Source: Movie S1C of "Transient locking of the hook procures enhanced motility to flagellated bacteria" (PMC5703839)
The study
The authues film fluorescently labelled flagellar filaments of swimming bacteria in soft agar and in a liquid crystal, to study how bacteria move and change direction in restrictive environments. A flagellum has a rotary motor in the cell envelope, a short flexible hook and a long helical filament. The filament's shape is used to infer rotation: normal (left-handed) means counterclockwise; curly or semi-coiled (right-handed) means clockwise.

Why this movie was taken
It is one of five example movies (S1A–E) of bacteria in 0.3% agar, whose matrix is not visible. The strain is Salmonella EM800, which has a single flagellum. Its filament protein FliC carries a cysteine labelled with a maleimide AlexaFluor dye (488 or 546; which one is not stated), shown in green. Single-panel widefield fluorescence, 100x oil objective, recorded at 193 frames per second. The printed clock runs from 0 to 647 ms. No scale bar is visible in the frames supplied. A circular arrow icon at lower left probably marks rotation direction, but this is not explained in the text available.

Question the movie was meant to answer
How do the shape, rotation and orientation of the filament, and the position and orientation of the cell, change over time in agar?

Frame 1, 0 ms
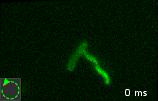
One Salmonella cell with a single flagellum is being filmed. Its dim, rod-shaped body is visible, probably through weak off-target dye or autofluorescence, while the labelled FliC makes the filament the brighter, thinner structure. An ion-driven rotary motor in the envelope turns this filament through the flexible hook. In known Salmonella swimming, counterclockwise rotation keeps the filament in its left-handed normal form and pushes the cell forward. Clockwise torque can convert it to right-handed semi-coiled or curly forms as FliC subunits change packing. A cell with one flagellum has no bundle to form or break up, so filament shape can be read as the output of one motor. The experiment asks how that output moves and reorients a body confined by agar, whose unseen mesh may block its path.

At the start, the filament leaves the body near one end and forms an acute angle with it, instead of trailing along its long axis. Bending at the hook would allow this, although the hook itself is not resolved. The filament is extended, with shallow, long waves that best fit the normal form and hence counterclockwise rotation. That reading is provisional: a single projected image shows neither handedness nor turning, nor whether the cell is swimming or trapped.

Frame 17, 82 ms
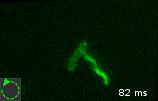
The motor appears to be spinning the filament fast while the cell goes nowhere, so the cell is probably trapped. The filament's shallow waves flip to nearly the opposite phase from one exposure to the next, and the same shape returns every second exposure, about every 10 ms. The simplest reading is steady rotation near 96 turns per second. Odd multiples of that speed would look the same, and steps of half a turn hide the direction. The filament stays extended, with waves about half a body length long throughout, so FliC packing probably remains in the normal form, supporting counterclockwise rotation. Handedness is still not resolved directly.

The body keeps its position and tilt. A freely swimming Salmonella, at a typical 20–30 µm/s, would advance about half a body length in this time, taking the filament's waves as a rough ruler for the normal pitch. Thrust is therefore probably balanced by contact with the unseen agar. The sharp angle between body and filament also persists, so the flexible hook probably transmits torque around this bend without realigning the two.

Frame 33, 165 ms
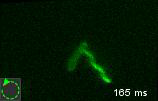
The motor probably keeps driving the normal-form filament counterclockwise, but the cell stays trapped. The filament's waves keep shifting phase and its tip keeps swinging, while its length and wavelength persist. This argues against FliC having switched to a semi-coiled or curly packing, and so against a sustained motor reversal. A brief reversal that left the filament normal could not be excluded from shape alone.

Until about 124 ms the same shape still returns at every second exposure. After that the repeats drift, and each exposure advances the waves by a little less than half a turn if they run toward the tip. The motor may therefore be slowing slightly, from about 96 to roughly 80 turns per second. Waves running toward the body would instead imply about 110 turns per second, so this is not yet proof of direction.

The body has now held its place and tilt for 165 ms, time for a free swimmer to cover about one body length. Continued rotation in this form is evidently not freeing it. Agar contact probably holds it, although adhesion would look similar, and the sharp body–filament angle may direct thrust poorly for escape.

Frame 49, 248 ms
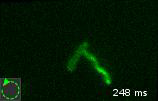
The motor probably slows markedly in this interval while still turning the normal-form filament counterclockwise. Until about 212 ms the waves still jump by nearly half a turn between exposures. From 218 to 238 ms they advance in small steps, and individual bends can be followed moving away from the body by almost half a wavelength in about 20 ms, or roughly 23 turns per second. Waves running toward the tip are what a left-handed helix turning counterclockwise should show, so this is the first real support for that direction. Larger jumps return by 248 ms, so the slowing is uneven.

The bends also become crisper as the steps shrink, because a slower helix smears less within an exposure. The dim tip at 233 ms is distinct again by 248 ms, so the filament has not broken; its end probably swung out of focus.

The body keeps its place and tilt, and the filament stays extended at the same sharp angle, so nothing indicates a lasting switch to semi-coiled or curly packing. Thrust still seems balanced by the agar or by adhesion, and mechanical load on the filament could be what slows the motor.

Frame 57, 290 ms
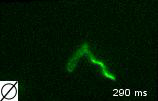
The motor probably stalls and then begins to turn backwards while FliC is still in its normal packing. From about 254 to 269 ms the bends nearly stand still, and they are sharp, as expected of a helix that barely turns during each exposure. Between 269 and 290 ms they run back toward the body by most of a wavelength, as a left-handed helix would if it turned clockwise, at roughly 40 turns per second. Fast counterclockwise turning sampled at this rate could give the same steps, but should smear the bends, which stay fairly crisp. The authors' arrow does not change until 290 ms, so this early reversal is my reading and not theirs.

At 290 ms their arrow gives way to a slashed circle. In companion movies the same sign covers periods when the filament visibly changes shape, so it more likely marks a transition or undetermined rotation than a full stop.

The filament keeps its full reach and long waves, so no clockwise conversion is visible. It does swing outward by about 10°, opening its angle with the body slightly. The body itself stays in place.

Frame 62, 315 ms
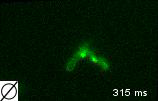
The motor is probably turning clockwise, and its torque is starting to push FliC out of the normal packing. The filament's projected reach falls by about a quarter, mostly between 295 and 311 ms, as its tip draws toward the body. Over the same time a bright spot forms over the body, a little behind the place where the filament leaves it, and it strengthens by 310 ms, when a second, weaker spot lies farther out along the filament. Tightly coiled filament overlapping itself at the inner spot would explain the brightening. In other work, conversion starts at the hook end and spreads outward, shortening the helix into semi-coiled or curly form.

The outer filament blurs as the spots brighten, so tilting out of focus could cause some of the shortening, and neither handedness nor the final form can be read yet. The slashed circle persists through this remodelling, which supports reading it as a transition or undetermined rotation. The body's two ends stay nearly in place, so the cell is not yet free.

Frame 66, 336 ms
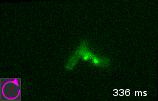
The motor has probably settled into clockwise rotation, with torque coiling the inner filament while the outer part still adjusts. The authors' icon supports this: the slashed circle persists to 331 ms, then a circular arrow appears at 336 ms that seems to point clockwise. Two closely spaced bright spots sit along the inner filament, as expected where neighbouring turns of a short-pitch helix are seen in projection. This fits semi-coiled or curly FliC better than the earlier long waves, but does not distinguish between them.

Both spots shift slightly toward the tip, which could mean that the conversion is spreading outward or that the new helix is turning. Since the inner spot moves away from the body pole, it is not simply overlap fixed at the attachment, as I suggested. From 326 ms the outer filament becomes broad and dim, probably from sweeping or tilting out of focus. The body's far end barely moves, so the new torque has not yet freed the cell.

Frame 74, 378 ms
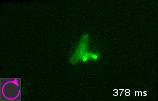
The clockwise motor has probably now loosened the cell from its trap, as the body begins to slide along its own long axis, led by the pole nearest the junction. Both ends shift the same way by about a fifth of a body length, steadily from about 350 ms, with a slight turn, so this is movement of the body and not just tilting. The speed, five to six body lengths per second, is already close to that of a free swimmer.

The filament's dim outer part fades and its reach shortens, while the two bright spots persist at roughly the same spacing. This fits a semi-coiled or curly form now extending close to the tip, though defocus could hide some uncoiled filament. The coil also swings, opening its angle with the trailing part of the body by roughly 30°. The inner spot hardly moves as the body slides past, perhaps because agar holds the coil while the flexible hook lets the body reorient.

The leading pole now projects well beyond the visible junction, so my attachment close to that pole is doubtful: the filament may emerge from the side, or fold back along the body.

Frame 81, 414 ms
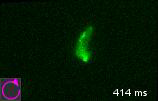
The clockwise motor probably continues, as the rotation icon is unchanged, and the body keeps sliding forward in the same direction. The leading pole advances by about another quarter of a body length in 36 ms, roughly seven body lengths per second. The trailing pole follows, closing on the coil. The inner bright spot stays almost fixed while the body passes it, so the agar may be holding that part of the coil and giving the filament something to screw against.

The filament meanwhile reorients. Its outer spot draws in, fades by 404 ms and is barely separable by 409 ms, leaving a compact coil beside the trailing pole. From 388 ms a bright streak forms along the body's side and sharpens toward the leading half, giving a curved outline. FliC filament is probably now lying beside or partly around the body, from an attachment near the leading third back to the coil, although tilt and defocus could also foreshorten the outer coil.

A coil that trails or wraps the body could push it this way, since clockwise turning of a right-handed helix also gives forward thrust. Pseudomonas putida, in other work, swims forward with its flagella wrapped around the body and turning clockwise (PMC5711944), although there the helix is left-handed. Elastic recoil of agar or hook is an alternative, but this displacement grows steadily and does not spring back.

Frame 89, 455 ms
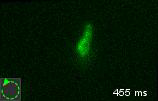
The motor has probably switched back to counterclockwise, and the coil beside the body is starting to come apart. Until 440 ms the rotation icon is unchanged and the filament stays compact: its streak along the body blurs, while a short bright bar forms across the trailing pole, probably one coil turn seen nearly edge-on. This fits semi-coiled FliC lying against or around the body, though wrapping is not resolved.

By 445 ms the icon is a dashed arrow that seems to point counterclockwise. At 450 ms the filament bends sharply at mid-body and the polar bar has shrunk to a spot. The kink could be a junction between converted and unconverted FliC, or simply a change of view. By 455 ms the spot is gone, and a faint haze begins to reach beyond the trailing pole. Reversed torque is probably pulling FliC toward the normal form, with some filament swinging outward, but blur or defocus hides its shape, so full conversion is not shown.

The body's forward slide ends at about 420 ms, some 25 ms before the icon changes, and the leading pole then holds its place. The cell has moved on but seems confined again; the agar may be blocking it, or the coil, now packed at the trailing pole, may no longer push well.

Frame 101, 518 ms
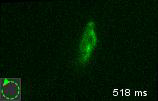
The motor probably keeps turning counterclockwise, as the dashed arrow is unchanged, but the filament is still folded along the body and unwinds only partly. By 461–466 ms it brightens again beside the trailing pole, so its dimming there at 455 ms was probably a change of phase or focus and not a completed uncoiling.

The filament smears into an even band over the body at 476 ms, then sharpens into a diagonal, a side streak by 497 ms and a bowed arc by 507 ms, now on the opposite side from the kink at 450 ms. This suggests that it sweeps around the body and then slows, perhaps against the agar. The arc's long bend fits FliC returning toward the normal form better than a tight coil, but a loosely wrapped semi-coiled filament could look similar.

The haze beyond the trailing pole roughly doubles between 455 and 497 ms and then stays, with a dim extension visible inside it by 507 ms. Filament is therefore probably emerging behind the cell. The leading pole creeps forward by about a tenth of a body length, much more slowly than during the clockwise slide, so any new counterclockwise thrust is still weak or resisted.

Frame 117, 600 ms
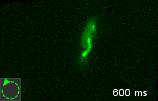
The motor probably keeps turning counterclockwise, as the dashed arrow is unchanged, and part of the filament now trails past the rear pole. At 533 ms the filament shows mainly as a spot near that end. A bent segment is visible by 539 ms and crisp by 554 ms, running from mid-body around the pole. This single long bend fits normal FliC better than the tight clockwise coil, supporting unwinding, but handedness is unresolved and the inner filament may still be wrapped. A dim haze beyond the bend is probably outer filament out of focus.

The bend gives way to a spot and streak at 549 and again at 585 ms, as expected of a helix turning through different projections, but no steady period emerges. From 590 to 600 ms its shape is almost constant. Either the helix has slowed or it makes about one turn per exposure.

The leading pole advances by roughly a tenth of a body length, nearly all of it before about 560 ms, while the bend itself keeps its place. Trailing counterclockwise thrust may be pushing the cell a little, with the body sliding off a filament that the agar holds, but the movement is too small and brief to show escape.

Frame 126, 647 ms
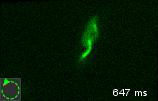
The motor may still be turning counterclockwise, as the dashed arrow persists, but its effect on the filament is uneven. Until about 616 ms the bend from mid-body past the trailing pole barely changes, as if the helix were stalled or turning once per exposure. It then straightens at 627 ms, bends at 632 ms, collapses to a spot and streak at 637 ms and is strongly curved again by 642 ms. Turning is therefore still going on, or has resumed, although rocking against the agar could look similar.

The body creeps forward by less than a tenth of a body length, so the filament's new trailing position has not produced swimming. The extended, long-wave filament of the start has not visibly returned either. Its outer part remains a faint haze, so full recovery of normal FliC packing is not shown.

By the movie's end, the reversals have moved the filament from its sharp side angle to a partly trailing position and carried the cell about four-fifths of a body length from its first resting place. Most of that advance came during the clockwise period. The cell has thus left its original trap, but is slow again and probably confined anew.

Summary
One rotary motor turns the FliC filament through a flexible hook, and its rotation direction biases FliC packing. At first the motor probably turned counterclockwise, near 96 turns per second until about 124 ms, with the filament extended and normal-like at a sharp angle to a stationary, probably agar-trapped body. Rotation then slowed, strongly by 218–238 ms, and the filament's waves nearly stood still from 254 to 269 ms. They ran back toward the body until 290 ms, perhaps an early reversal. From 295 ms, under the authors' transition sign, the filament shortened and bright spots formed. From 336 to about 440 ms, probably under clockwise rotation, it became compact and folded along the body. By 445 ms counterclockwise rotation had probably returned. The filament then partly trailed behind the cell, but its original extended form was not visible by 647 ms.

The body moved one way throughout, led by the pole nearest the original junction: about half a body length between 336 and 455 ms, nearly all from 347 to 420 ms, then about a further quarter, slowly, by 647 ms. The cell left its original position, but sustained free swimming is not shown.

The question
The movie answers partly. Filament shape and orientation are clear at the extremes: extended and angled at 0 and 248 ms, shortened with bright spots at 336 ms, folded along the body at 455 ms, and partly trailing at 647 ms. The body holds its place until about 340 ms. It then shifts about four-fifths of a body length by 647 ms, tilting by roughly 10–15° at 455 ms and partly returning, though filament overlap makes the trailing pole uncertain. Rotation is read mainly from the authors' icons and filament shape, which are not independent. When the waves are slow enough to follow, at 218–238 ms, they run toward the tip, as a left-handed helix turning counterclockwise should. The bright spots at 336 ms lie about 0.6 of the earlier wavelength apart, which fits a shorter-pitch helix: in E. coli, curly filaments have a pitch about half that of normal ones (PMC7522084). Handedness, semi-coiled versus curly form, true wrapping and contact with agar remain unseen.

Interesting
1. The fast displacement, six to seven body lengths per second, falls within the probable clockwise episode, while the coil's inner bright spot stays almost fixed and the body passes it. This resembles the screw-like movement of some polar flagellates with wrapped filaments, which helps spreading through obstructed surroundings (PMC6299084), although those cells often screw slowly. High confidence in the direction and timing, low in the mechanism; agar recoil could contribute. Test with direction-locked motors, 3D imaging and tracer beads in the agar.

2. The waves appear to reverse at about 269–290 ms, before shortening at 295–311 ms and before the clockwise icon at 336 ms. The motor may reverse first and FliC repack only as clockwise torque builds. Moderate confidence in the order of slowing and shortening, low to moderate in the early reversal, because sampling could disguise fast forward turning. Test with faster imaging and a separate marker of hook or body rotation.

3. Compaction takes tens of milliseconds, yet the extended form is not visible about 200 ms after the counterclockwise icon returns. The body or agar may hinder unwinding; defocus could hide recovery. Low to moderate confidence. Test recovery times in liquid and in several agar concentrations, using volumetric imaging and FliC mutants with altered polymorphic stability.

